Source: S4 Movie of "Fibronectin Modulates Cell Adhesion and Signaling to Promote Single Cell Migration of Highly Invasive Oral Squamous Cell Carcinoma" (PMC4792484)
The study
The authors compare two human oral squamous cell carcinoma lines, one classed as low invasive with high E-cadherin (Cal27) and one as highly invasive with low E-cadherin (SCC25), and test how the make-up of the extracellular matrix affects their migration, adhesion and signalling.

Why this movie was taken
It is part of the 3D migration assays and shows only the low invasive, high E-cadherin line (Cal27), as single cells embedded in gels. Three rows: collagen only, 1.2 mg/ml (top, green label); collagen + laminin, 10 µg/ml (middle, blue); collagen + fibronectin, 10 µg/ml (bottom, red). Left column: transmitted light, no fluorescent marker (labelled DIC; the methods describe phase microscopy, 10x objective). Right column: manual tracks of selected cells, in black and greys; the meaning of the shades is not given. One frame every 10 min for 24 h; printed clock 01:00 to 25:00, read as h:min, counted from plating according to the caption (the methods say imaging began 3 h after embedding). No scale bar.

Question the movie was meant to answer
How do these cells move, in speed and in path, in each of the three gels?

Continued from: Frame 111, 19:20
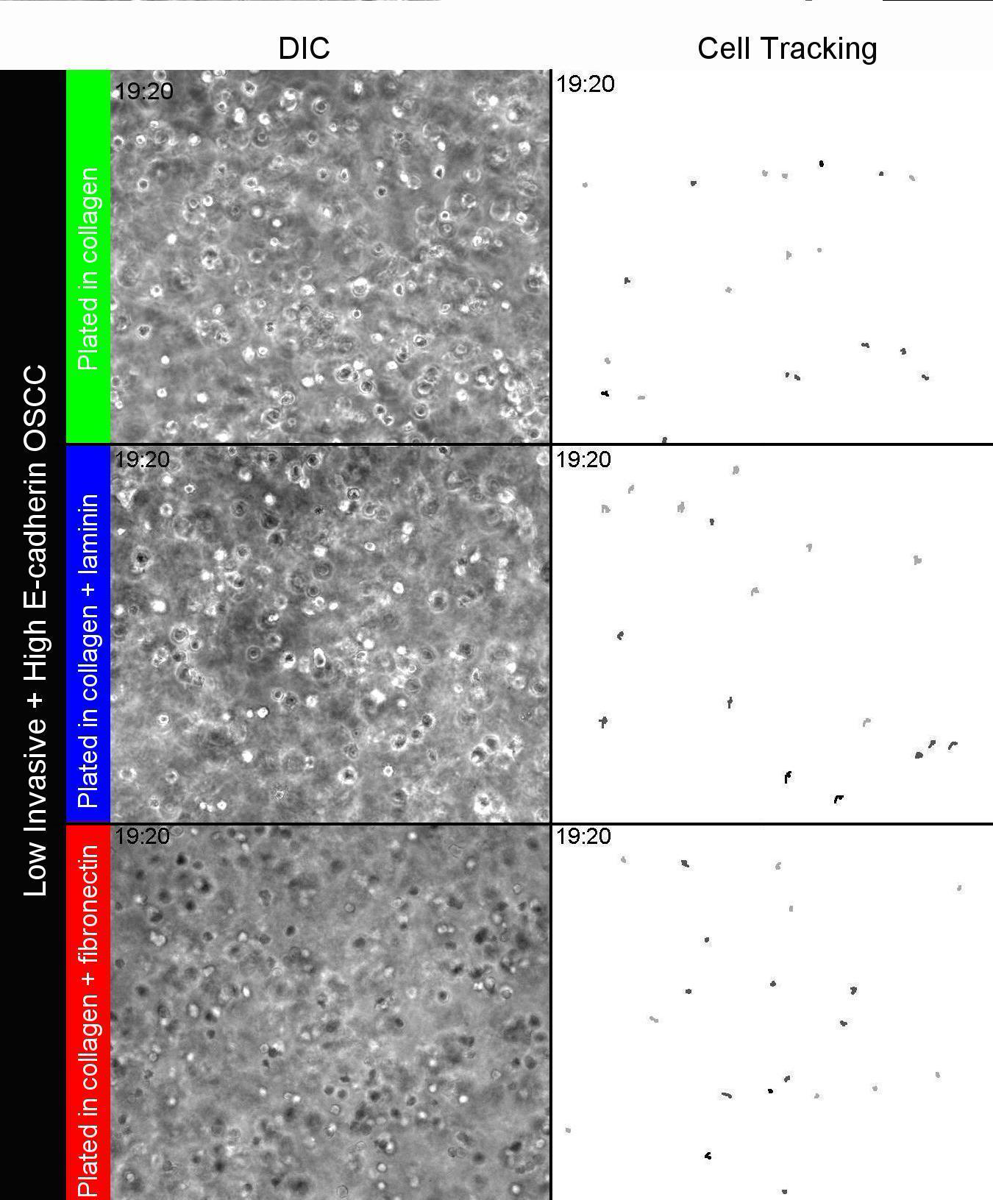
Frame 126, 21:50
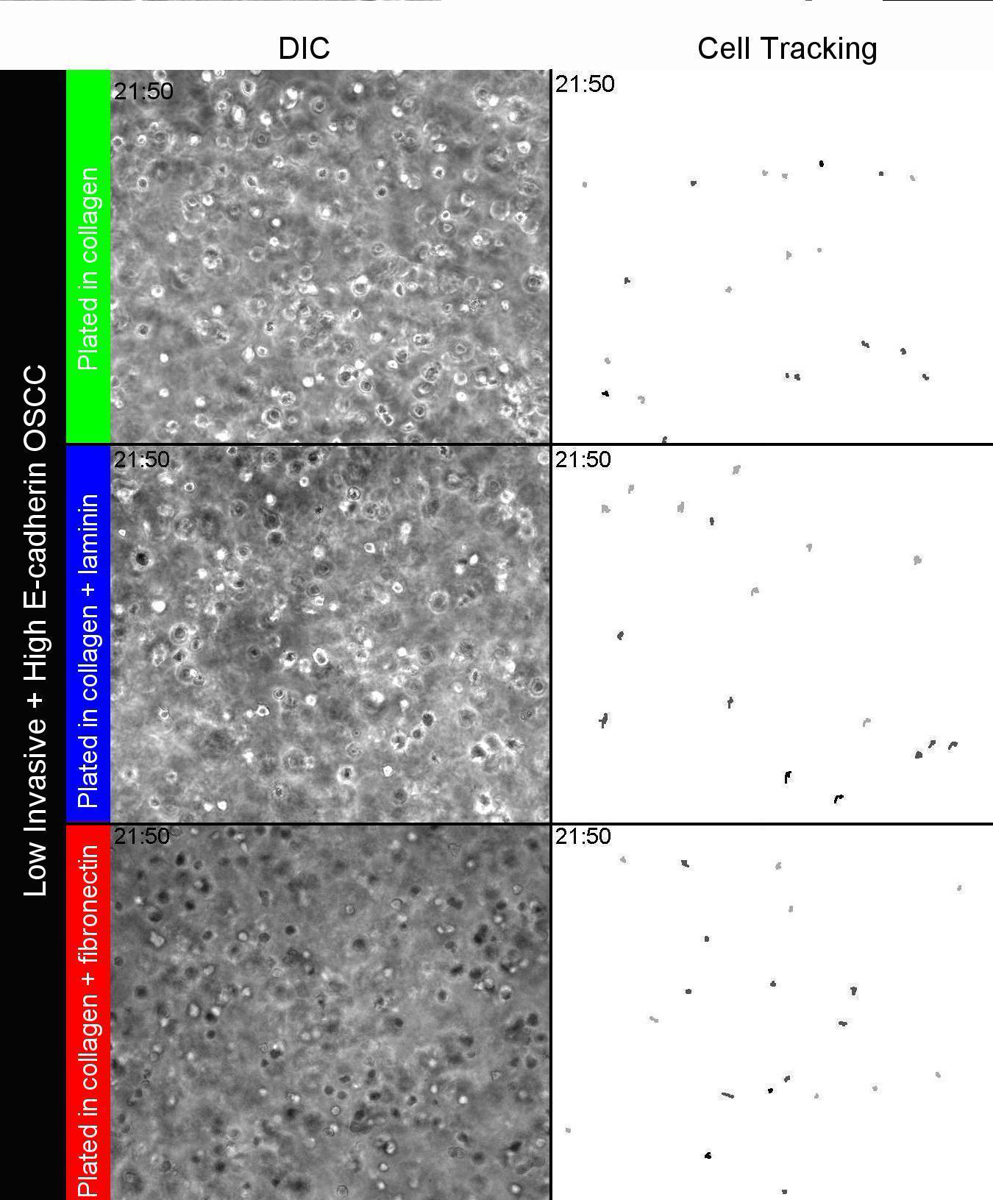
A Cal27 cell in laminin starts to put out protrusions. It is the end cell of a short row of three, near the rough-edged group; around 21:00 its outline turns ragged and a thin spike appears on its free side, and by 21:50 several spikes surround it. The two rounder cells of the row stay smooth. Thin actin-based protrusions reaching for fibres are the likeliest reading, since the spikes are straight and persist over successive images, unlike blebs. They point several ways, so the cell has not yet chosen a front, and its body stays in place.

Other cells stay confined to their starting places and keep the same neighbours. A few tracks gain a nub, such as one in collagen, two in laminin and one in fibronectin. Each is a small fraction of a cell diameter without shared direction, so neither gel drift nor crawling has resumed. The merged laminin body rounds further, as expected of a tightening contact or a single cell. The fibronectin gel darkens and flickers as a whole, which is illumination rather than a cell response.

Nearly 21 hours into the recording, at least one cell can still reshape itself, so poor viability cannot be the general explanation. Confinement and weak or unpolarised signalling remain unresolved.

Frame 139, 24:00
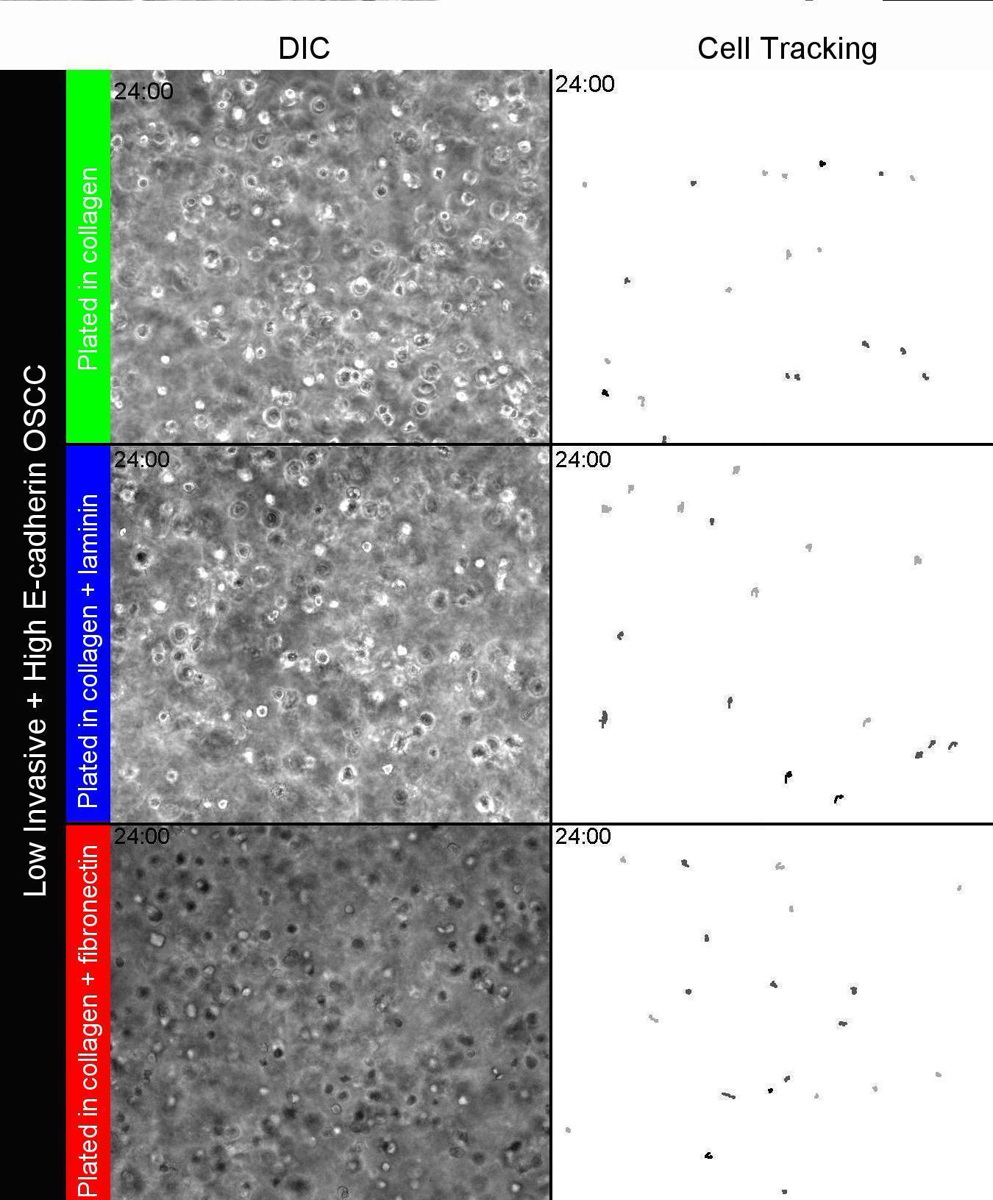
The spiky Cal27 cell in laminin becomes elongated and reaches its neighbour. Spikes multiply on both sides by about 22:30; then the body narrows along the line of the row, and by about 23:00 a thin process spans the gap to the rounder cell beside it and is still there at 24:00. The cell has thus gained an axis, either because it pulls on fibres stretched between the two or because it is starting a cell contact that E-cadherin could stabilise. The body itself hardly advances, so this is polarisation and reaching, not yet migration. Its rounder neighbours keep smooth outlines.

Cells elsewhere remain in place for another two hours. One collagen track, one laminin track and one fibronectin track each gain a small nub or thicken, by a fraction of a cell diameter and without a shared direction, which fits rocking in place or tracking error. The large rough-edged body near the lower edge of the laminin gel loses about a third of its bright rim, from a change in volume, adhesion or depth.

Twenty-three hours into the recording, one cell shows that protrusion is possible in this gel, yet it is a single case, and nothing here shows that laminin caused it.

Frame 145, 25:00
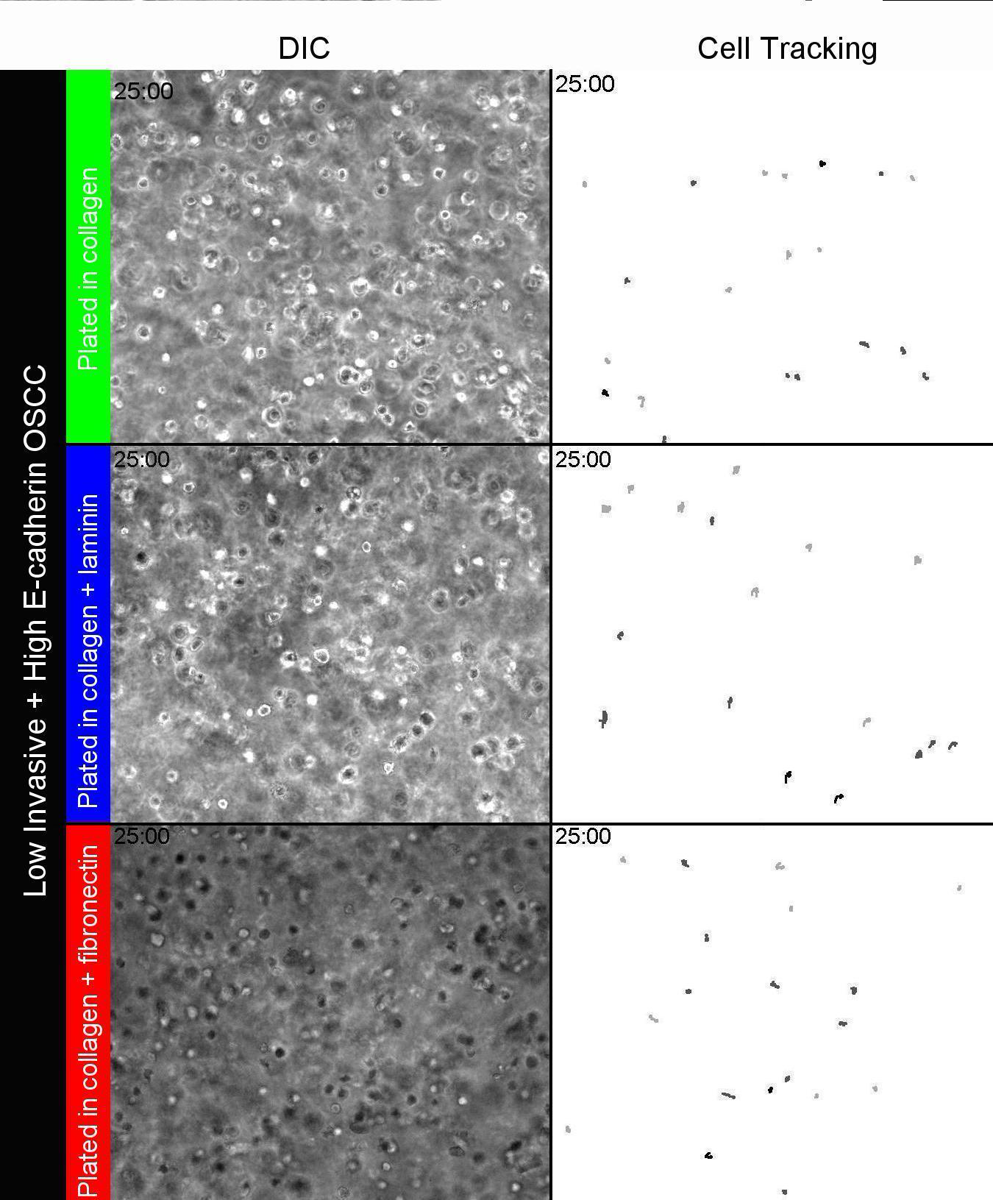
Cal27 cells end the recording almost where they began, still mostly rounded beside the same neighbours in all three gels. The spiky laminin cell stays elongated and ragged to the end, its tapered end toward the rounder cell next to it. The row of three draws slightly closer but does not move off. In this last hour its protrusion has served contact or anchoring rather than travel.

One collagen track and one fibronectin track gain only a nub. Another fibronectin track vanishes at 24:10, probably because manual tracking ended, since no cell is seen crawling away. The merged bodies in laminin and fibronectin remain compact.

Over 24 hours, then, these cells show little true speed and short, non-persistent paths in every gel. The longer laminin tracks owe their extra span mainly to the early shift. What the cells do instead is local: they withdraw early processes, occasionally divide, tighten against touching neighbours and now and then put out spikes. Laminin or fibronectin at this dose does not visibly mobilise them. The division and the late protrusion show that some cells are alive, but viability across the population and confinement by the gel remain untested.

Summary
Cal27 cells embedded singly in collagen stay mostly rounded and nearly stationary for 24 h. To travel in 3D, a carcinoma cell must grip fibres through integrins, hold a stable front and rear, contract with actomyosin, and squeeze through or digest the network. Laminin and fibronectin add integrin ligands, but neither visibly starts this cycle. Between 01:00 and 01:10 the laminin gel deforms and carries its cells; about two thirds of the final span of those tracks exists by 05:00. Afterwards, tracks in all three gels thicken by similar amounts, which fits rocking or tracking error. The cells are not inert. Some collagen cells withdraw long processes by about 03:00, one divides at about 03:00, touching cells in fibronectin and laminin merge into compact bodies by about 19:00, and one laminin cell grows spikes and elongates from about 21:00. High E-cadherin alone is unlikely to hold single cells, but it may draw touching ones together. Weak polarity and confinement remain possible causes; poor viability can explain only part.

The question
The movie answers it partly. In all three gels, cells have very low net speed and short, non-persistent paths: most end within about one cell diameter of their start (01:00 versus 25:00). Laminin tracks span furthest, but 01:10 and 05:00 show that this mostly reflects an early common shift; later they grow about as much as tracks in collagen and fibronectin. Fibronectin produces a few small scattered steps, as in collagen, without sustained migration. In the paper's companion movie of SCC25 in the same three gel types, tracks spread roughly two to three times as far, so such gels can be crossed and such tracking can show travel. Subtle differences between gels cannot be judged: there is no scale bar, few cells are tracked, steps approach tracking error, and five laminin images (at 07:30, 12:20, 16:20, 18:20 and 22:10) repeat earlier ones. The movie does not show why the cells stay put.

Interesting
1. The early laminin shift squeezes the field along one axis and widens it along the other, so the gel itself deforms. I am confident the motion is shared, less so of its cause. Beads in cell-free and cell-containing gels would separate settling from cell traction, and subtracting bead motion would correct the tracks.

2. Touching cells become compact bodies: a cluster in fibronectin, a stacked pair in laminin, and the two bodies left by the collagen division. E-cadherin contacts tightening is my first guess, as blocking E-cadherin stops aggregates forming in mammary lines (PMC6361217); engulfment, fusion or overlap in depth remain possible. Confocal z-stacks with membrane and nuclear markers, with and without E-cadherin blocking antibody, would tell.

3. Protrusion and travel are uncoupled. Collagen cells retract long processes early, and late in laminin one cell sprouts spikes, elongates and reaches its neighbour, yet none of them migrates. I am confident of the shapes, not of the cause. Live F-actin and fibre imaging, with integrin or protease inhibition and viability dyes, would show whether grip, polarity or passage is missing.

